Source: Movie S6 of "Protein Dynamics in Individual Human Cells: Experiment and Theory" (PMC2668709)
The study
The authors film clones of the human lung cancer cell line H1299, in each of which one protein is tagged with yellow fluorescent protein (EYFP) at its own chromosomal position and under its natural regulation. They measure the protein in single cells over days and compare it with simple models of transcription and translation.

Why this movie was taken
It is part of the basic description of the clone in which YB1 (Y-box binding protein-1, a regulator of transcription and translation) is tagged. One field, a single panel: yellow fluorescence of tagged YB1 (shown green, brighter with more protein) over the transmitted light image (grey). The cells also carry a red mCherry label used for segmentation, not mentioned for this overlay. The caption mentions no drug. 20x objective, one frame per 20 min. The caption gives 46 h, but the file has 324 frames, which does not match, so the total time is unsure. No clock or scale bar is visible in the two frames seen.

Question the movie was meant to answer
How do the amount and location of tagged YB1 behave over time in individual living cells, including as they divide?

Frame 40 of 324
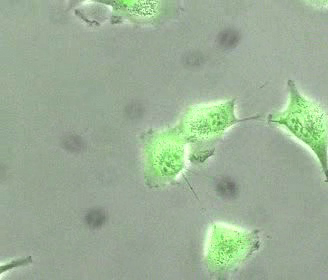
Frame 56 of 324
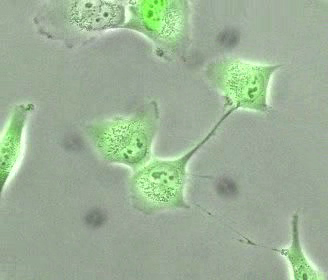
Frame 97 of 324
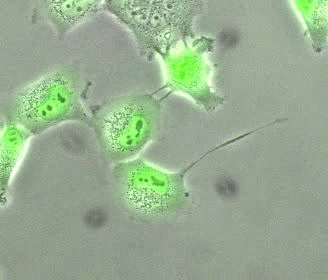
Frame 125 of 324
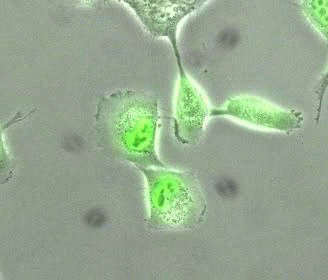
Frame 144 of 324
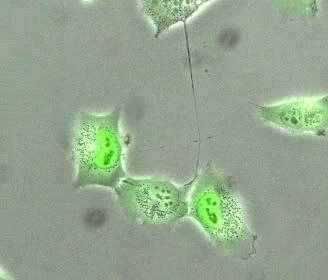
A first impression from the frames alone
The lag before YB1 returns to the nucleus seems shared within a family but differs between families. Seen: nuclear excess first appeared about 34-38 frames after birth in the three founder daughters, 45-49 in the pair born near 109, 30-35 in the prompt pair and 45-54 in the delayed pair. The edge cell's daughter, about as old as the prompt pair, still lacked clear excess at 247 and had a modest one by 259-263. The prompt and delayed pairs are cousins in the same dish and often touch, yet they differ. Inference: newborns may inherit a timer or starting state from the mother, such as YB1 amount, mRNA load, import capacity or G1 length, and local conditions may matter less. There are very few families and the onsets were judged by eye.

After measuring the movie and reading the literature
Sister cells often restart nuclear YB1 at different times
After division, cells in this one film differ widely in when YB1 builds up in the nucleus again, but in 2 of 5 measurable sister pairs the sisters restarted 11-13 frames apart, so the delay is not shown to be a family trait.

Tagged YB1 is shed from the nucleus after division and later builds up there again. The first reader judged by eye that the delay is common to sisters but differs between families, and suggested an inherited timer.

The decisive test, dozens of families with nuclear masks, cannot be run: there is one YB1 field. The test I could run went against tight sharing.

The overlay mixes phase halo with green, so I used the companion movie S5, which shows the same cells frame for frame. I followed 14 cells from 7 mothers and compared nucleus with cytoplasm about every four frames, then repeated this with jittered positions and six definitions of onset.

The spread of delays is real: 12 of 14 cells reached an N/C ratio of 1.5, between 28 and 49 frames after birth. But sisters agreed within 5 frames in only 3 of 5 pairs. P1 crossed at 36.5 frames and P2 at 49; D2 at 38 and D1 at 49; both splits are plain in the images. Sister gaps averaged 6.3 frames against 7.7 for non-sisters, and none of six measures gave P below 0.05. Some eye-judged entries were off: 45-49 fits only one of the pair born near 110, and the edge cell's daughter already had clear excess by 244-248. The founder daughters come from two mothers. Five pairs cannot rule out a moderate correlation (about 0.4), and a late S pair was cut off by the end of the film.

Sisters did share the lowest YB1 level after division (6 of 6 pairs closer than the non-sister mean, P = 0.0006; 0.005 without the brightest pair), and lower-trough families were later. Yet within pairs the lower sister was later in only 2 of 5, so level does not explain the splits, and the two measures are not independent.

The mother's time in mitosis also tracks delay: about 42 frames rounded for the delayed pair's mother. P2 was equally late after about 8 frames. Mechanism remains untested.

The source paper plots variable YB1 onset (Fig 5B), nuclear recovery (Fig S2) and mother-daughter correlation of level (Fig S3B); I found no sister comparison, though Fig 2 and several supplementary figures were not opened. Sister similarity in transcription and timing is well established elsewhere.

Verdict: variable delays confirmed, family-shared delays not established, shared YB1 level ordinary. The other movies tag other proteins.

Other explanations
1. A real family-shared timer, with P and D as exceptions (about 20%). For: 3 of 5 pairs agree within 5 frames; both S cells are late; family means vary with trough. Against: 0 of 6 onset measures gave P below 0.05.

2. Cell shape and widefield thickness create or exaggerate onset differences (about 30% contribution, not exclusive). For: P2 stayed narrow until about age 50; D2 spread flatter than D1. Against: P1/P2 differ by 6.6-7.7 frames and D1/D2 by 11-13 on nuclear intensity alone. Thickness correction was not possible.

3. The mother's time in mitosis sets the daughters' lag (about 15%). For: the delayed pair's mother stayed rounded about 42 frames, the edge cell's about 16, the others about 6-9; rho 0.67 with onset, treating sisters as independent. Against: P2 is as late as D1 after about 8 frames; the S pair is late with full rounding of about 6 frames; it cannot explain splits inside a pair.

4. Neighbours or local conditions: untested, one field. The reader's inference that they matter less is therefore also untested.

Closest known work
Nearest: PMC6418128 (opened). In mouse ES cells, transcriptional activity is strongly correlated between sisters, passed from mother to daughter, and differs between families. Same idea in general form; differs in using short-lived reporters of other genes, about 50 sister pairs per line.

PMC2668709 (source, opened): same clone and movie; reports variable onset and inherited YB1 level; no sister comparison of onset found.

PMC6423720 (opened): phase durations are strongly correlated between sisters, so a partly shared G1-linked lag would be unsurprising.

PMC6299096 (opened): intermitotic times correlate 0.73 in sisters and 0.34 in cousins (colon cancer cells).

PMC7072210 (opened): YB-1 live imaging in A549; cytoplasmic in G1, nuclear in G2/M; no lineage comparison in the passages read.

PMC7018508 and PMC9822260 (seen in search only): sister and lineage correlations in cell-cycle timing.

Left as new: only the sister comparison of nuclear YB1 onset itself, which is negative or inconclusive here (5 pairs).

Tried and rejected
- Scoring the green overlay: display-scaled and mixed with phase halo; S5 used instead.
- Nuclear hinge fit: noisy where signal is still falling; kept as one of six measures.
- Mitotic duration as the main cause: correlates with onset but fails for P2 and S and cannot split sisters.
- Trough level as the cause of sister splits: right direction in only 2 of 5 pairs.
- Saturation, duplicates: saturated pixels at most 0.1% in the four S5 frames tested, no duplicated frames. Bright-field background fades over time; S5 background is stable (median 23-29).
- S1 was lost after age 36 and its age-28 cytoplasm click was off the cell; S2 censored; both left out of onset tests. U2 was missing for ages 32-36 near the frame edge, so its onset is interpolated from age 28 to 40.
- L2 left before onset; E1's sister was not followed.
- Clicks were placed by one observer who knew the families; not blind.

